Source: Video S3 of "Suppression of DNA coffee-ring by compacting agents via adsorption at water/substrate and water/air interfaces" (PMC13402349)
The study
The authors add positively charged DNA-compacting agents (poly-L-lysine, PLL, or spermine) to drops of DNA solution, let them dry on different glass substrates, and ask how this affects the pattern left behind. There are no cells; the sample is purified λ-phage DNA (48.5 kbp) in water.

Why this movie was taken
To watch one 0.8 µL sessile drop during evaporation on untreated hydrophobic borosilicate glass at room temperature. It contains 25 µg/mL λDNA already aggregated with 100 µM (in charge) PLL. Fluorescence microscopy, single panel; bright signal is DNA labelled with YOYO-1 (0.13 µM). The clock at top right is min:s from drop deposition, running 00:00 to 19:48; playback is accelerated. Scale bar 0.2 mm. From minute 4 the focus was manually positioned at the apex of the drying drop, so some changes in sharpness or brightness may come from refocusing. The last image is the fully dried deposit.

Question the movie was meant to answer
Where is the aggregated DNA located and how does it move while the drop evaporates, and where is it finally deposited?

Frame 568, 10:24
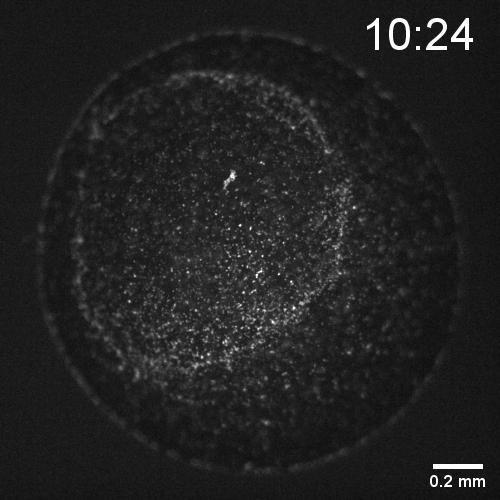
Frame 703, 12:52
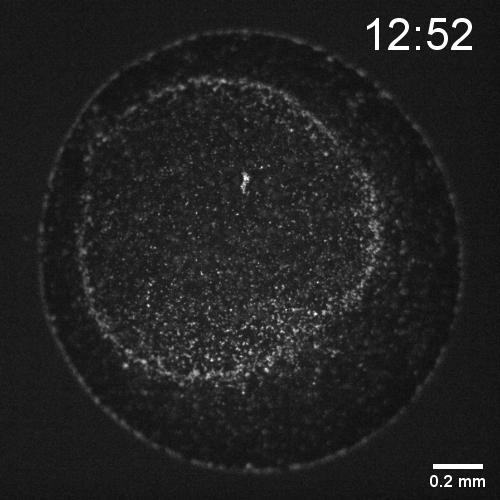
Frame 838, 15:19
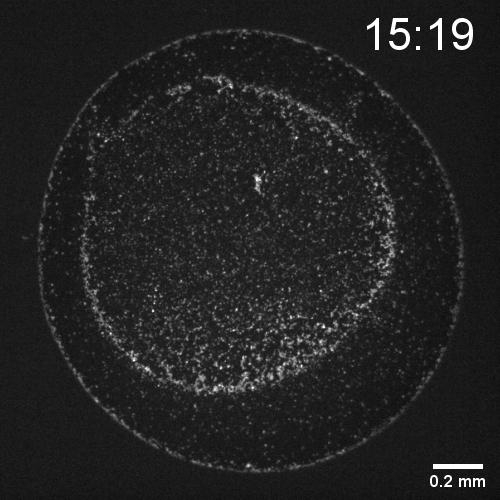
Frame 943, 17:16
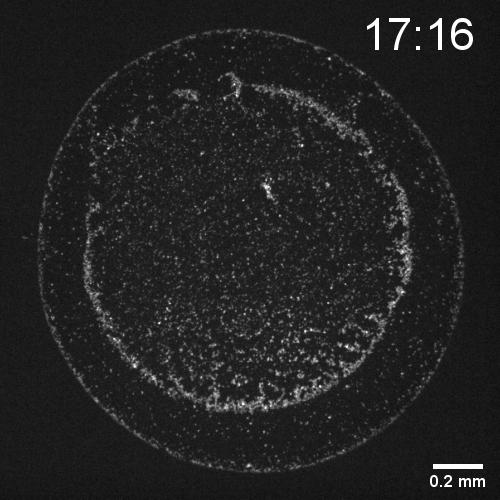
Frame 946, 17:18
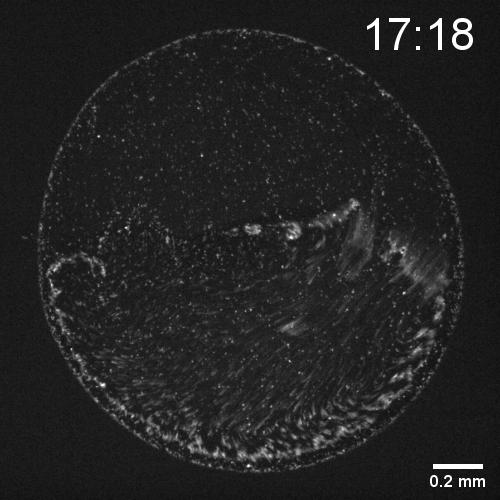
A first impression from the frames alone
One short stretch of raft border seems anchored and survives as a faint imprint in the dried deposit. Seen: the raft has a persistent corner with a straight flank beside it, and this side hardly moves while the opposite side advances. At 17:16 a short line of specks marks that corner. After the raft is swept away, a faint short line of specks remains at nearly the same place until 19:48, with a fixed bright speck beside it. Inference: part of the border was already attached to glass, or to a structure joining raft and glass, before the burst. That would explain the uneven widening as a raft stretched from a tether, and would link the two populations the notes treat as separate.

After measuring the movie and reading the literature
Faint line was not a raft anchor
In one drying drop, a short line of DNA specks left in the deposit is mostly a fixed row near the glass that the floating DNA layer slid past, not a piece of the layer's edge that had been anchored.

The drop holds two DNA populations: aggregates floating at the air-water surface as a raft, and aggregates stuck on or near the glass. The first reader proposed that one raft corner was glued to the glass and left a torn-off piece. The line is real; the glue is not supported. All of this is one drop, one corner and one burst, without depth data, so attachment to glass is inferred.

A row of specks about 160 µm long, with one bright speck beside it, lies at the upper-left corner before the burst and persists to the end. Of 8 specks in its upper part, 7 are in place beforehand, against 21% by chance; of 4 in its lower part, only 2. The upper part is a spur outside the raft, running towards the contact line. The true raft flank below it is not preserved: it matches the deposit at 0.24, against 0.84 in both zones of glass-bound specks.

The raft is not held there up to the burst. Among specks tracked near the corner, those moving at least 3 px were 7 of 11, 11 of 16 and 7 of 13 between frames 573 and 711, and 12 of 23 between 839 and 939, while the row top stayed still. From about frame 620 the border peels inward and the bright speck stays. One window goes the other way: in 741-839 only 1 of 23 moved. The left flank and interior were slow then too, so this does not single out the corner, but a temporary hold is not excluded.

How old is the row? During a brief refocus near 08:10, nine minutes before the burst, the bright speck is sharp and in place. For the upper row the evidence is moderate: 5 of 8 specks match, and 10 of 1357 random places correlate as well. The lower end cannot be dated, and some of its material moved with the raft, so the border may have contributed to it.

Best explanation: a two-dimensional view merges a fixed row of aggregates with a raft border passing over it, giving an apparently anchored corner. The bright speck's 2.1 px shift at the burst, shared in part by other specks, shows that attachment is not rigid.

The paper does not describe the line. It does report DNA at both interfaces, which suffices; its Fig. 3A shows the corner without comment. The second drop, on hydrophilic glass, dries differently and is no test. What is left is an unreported local detail of low interest.

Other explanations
1. Border anchored to the glass until the burst (first reader). For: slow corner in 741-839 (1 of 23 moved). Against: motion in 4 of 5 windows, 12 of 23 moved in the last one before the burst; border peels off from about frame 620; flank not preserved. About 0.04.
2. Temporary or weak holding at the bright speck, later released. For: corner-ray border stays over the speck from about 450 to 620 while the left-flank ray moves in; stillness in 741-839. Against: material already sliding by 573-631 (7 of 11); the speck dominates the blurred ray. About 0.1.
3. Lower end of the line shed by the border, upper part independent. For: lower specks match 2 of 4 only, 0.66 before the burst, and cannot be found early. Compatible with the best explanation; untested.
4. Whole row laid down during the sweep. Against: 7 of 8 upper specks beforehand. Under 0.01 for the upper row; not excluded for 2 of 4 lower specks.
5. Compression noise. Against: discrete specks fixed over hundreds of frames, on both sides of the burst. About 0.01.

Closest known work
Nearest: PMC13402349 (opened, the source). Same drop; it already has interface-trapped and substrate-adsorbed DNA, which is enough to explain a fixed row under a moving raft. Left as new: only the unreported detail that a row of specks lies beside the raft corner in this one drop.
PMC4835725 (opened passages): particles caught by the descending surface form a quasi-solid layer that deposits at the end; different material, no anchoring in the passages read.
PMC12604613 (opened passages): nanotube material on a drop surface is redeposited and chains interact with a pinned contact line; differs in material and place.
PMC5316993, PMC9163176, PMC7483418: search openings only, not opened. No hit described a raft tethered to glass at one border segment.

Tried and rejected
A first contact-line mask failed (threshold at background level), so its depths and strip ranking were redone. One tracking script returned nothing and was rerun. Tracking at the lower right border was unreliable (match 0.4). The automatic edge finder in a check jumped between features and is not used. In 597-657 the tracker seeded on the fixed speck followed passing raft material (6.4 px), so single seeds next to it are not decisive. The 02:49 focus cannot date the row because the rim is saturated. Refraction as the cause of the speck's 2.1 px jump is disfavoured because its offset from a rim speck stayed within about 0.3 px from 451 to 941; drag by the sweep is likelier but unproven. My first version called early presence of the whole row decisive; the random-place control supports that only for the bright speck and, moderately, the upper row.

